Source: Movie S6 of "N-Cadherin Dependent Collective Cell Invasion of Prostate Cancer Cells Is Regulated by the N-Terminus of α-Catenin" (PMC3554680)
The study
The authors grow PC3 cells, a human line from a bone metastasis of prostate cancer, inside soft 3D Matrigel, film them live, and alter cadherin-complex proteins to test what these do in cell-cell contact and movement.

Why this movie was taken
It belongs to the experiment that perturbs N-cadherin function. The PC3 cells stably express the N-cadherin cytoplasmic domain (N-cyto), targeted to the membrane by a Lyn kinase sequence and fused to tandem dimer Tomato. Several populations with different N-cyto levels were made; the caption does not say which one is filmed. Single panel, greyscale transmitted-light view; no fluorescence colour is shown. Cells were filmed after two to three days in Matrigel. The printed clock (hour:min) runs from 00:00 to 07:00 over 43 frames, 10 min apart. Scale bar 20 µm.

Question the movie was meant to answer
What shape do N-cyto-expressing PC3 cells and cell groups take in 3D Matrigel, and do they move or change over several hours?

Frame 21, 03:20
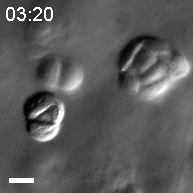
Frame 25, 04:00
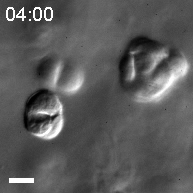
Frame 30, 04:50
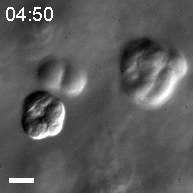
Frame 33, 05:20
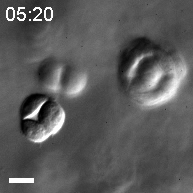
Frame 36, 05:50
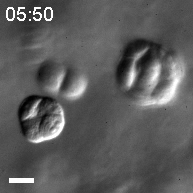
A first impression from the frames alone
A cell contact sweeps about half a turn around the group while the far flank lags, suggesting one cell creeps around its neighbours. Seen: the outer end of one border starts on the lower right flank at 03:00. It climbs that flank through 04:00-04:50, lies near the top by about 06:10 and reaches the upper left side by 06:50-07:00. The opposite flank and other borders do not keep pace, and some turn the other way at 03:20-04:00. Established: coherent rotation of whole clusters is known in laminin-rich gels and is usually linked to intact cell-cell coupling. Inference: these cells may slide past one another around a shared centre, a shear-type motion expected if cadherin-actin coupling is partly weakened without loss of adhesion. The border breaks up at 04:20-05:10, so its identity through that gap is assumed. Net turning inside a group that barely travels could be a form of motility that invasion measurements miss.

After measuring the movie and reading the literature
A small tumour-cell ball turns without travelling
In one small ball of prostate cancer cells the boundaries between cells move around the edge for hours while the ball barely travels, but a single optical slice cannot show whether the whole ball tumbles or one cell creeps past its neighbours.

The test this claim needs, tracking each cell in three dimensions, cannot be run on a single optical slice. What can be judged is one ball in one movie, and the creeping-cell reading is neither shown nor excluded.

The ball of N-cyto PC3 cells barely travels, yet its inner borders keep moving. A path started on the lower-right border at 03:00 runs up the right flank, over the top and to the upper left by 07:00, 182 degrees counter-clockwise, and scores above all 200 time-shuffles. But an unanchored path scores higher still, starts on the top border and nets only 76 degrees. The two meet at about 04:00, when the top border has swung clockwise, the other counter-clockwise, and the wedge between them leaves the section. Which border makes the later sweep is therefore open. The gap at 04:20-05:10, which worried the first reader, is less of a problem: a border can be followed through it.

The lagging flank is partly real. The left border stands still until about 03:30 and is then lost. From 04:10 to 05:20 right, bottom and newly seen left borders all turn the same way at unequal rates; in the last 50 minutes top and right turn by 37 degrees while the bottom goes backwards. Texture correlation finds no net rotation at all.

My best guess, about 50%, is that the ball tumbles in three dimensions and deforms. Borders in a slice through a tumbling ball converge, vanish and reappear. A rigid tumbling model fits the by-eye angles with cost 7.2; four synthetic rigid balls gave 6.1-7.5, four balls of independently moving cells 7.5-10.5. That is weak support: the groups touch, and the rigid model also fits a noise-free ball with one creeping cell. Creeping keeps about 25%, shape change without turning about 20%.

Cause is untested. None of four opened movies shows such a sweep by eye, but none holds a matched ball. Raised E- and P-cadherin in N-cyto cells makes weakened coupling only one possibility.

The paper's text passages and Figure 3 describe spherical, non-invasive clusters, with no turning. Cluster rotation in 3D gels is known, in MDCK cysts and reportedly in breast cancer lines, and sliding within rotating sheets has been modelled. What is left is one unreported example, worth a z-stack with labelled nuclei.

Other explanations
1) One cell creeps round its neighbours, about 25%. For: opposite-sense border motion at 03:20-04:00, unequal rates at f26-33, bottom border reversed at 06:10-07:00. Against: same-sense motion of three borders at f26-33. The model fit does not count against it, since noise-free one-cell shear also fits a rigid model. No neighbour exchange is seen.

2) Cells change shape in place and borders swap identity, with no net turning, about 20%. For: the higher-scoring unanchored path (+76), the border merger at f24-25, near-zero texture rotation. Against: the smooth mid-radius track and the equal 37 deg turn of two borders at the end.

3) Focus drift, stage rotation or splicing, about 5%. No frame jump; the nearby doublet has a different, smaller time course. Focus drift was not measured.

4) Weakened cadherin-actin coupling as the cause: untestable here. Parental PC3 lack alpha-catenin, the clone is unnamed, and no matched control ball exists.

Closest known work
Nearest opened: PMC12714399 (passages). MDCK cysts rotate collectively in 3D, E-cadherin-null cysts do not, and its introduction says breast cancer lines can form clusters that spontaneously rotate in 3D. Same: turning without invasion. Different: MDCK, whole-cyst rotation. Left as new: one unreported instance of internal turning in an N-cyto PC3 ball; sheared turning would be newer but is not shown.

PMC4686989 (passages): 2D confined-sheet model with rotation, and cells sliding past each other at high density. Same idea of rotation with shear; different: theory, 2D, many cells.

PMC9943890 (opening only): T84 colonies rotate in 2D.

PMC3277511 (coherent angular motion) and PMC2373504 (motile cells in non-invasive acini): titles seen as references in a check, not in the open collection, so unread; they may be closer.

PMC3554680 (source, opened): no rotation in the passages read.

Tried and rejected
Automatic local-contrast mask: clipped the upper right of the group, replaced by a circle fit. Sector texture correlation: exact on synthetic shifts, mixed signs on real frames; it counts against a clear in-plane rotation, though DIC shading and section changes may blunt it. Net path angle as a test: shuffles reach 192 deg. Rigid-model fit as proof against shear: it also fits noise-free sheared balls, and rigid and independent synthetic balls touch at 7.5. Background registration: failed in one patch. Not run: one-cell shear with jitter, and angle tracking in the other movies.

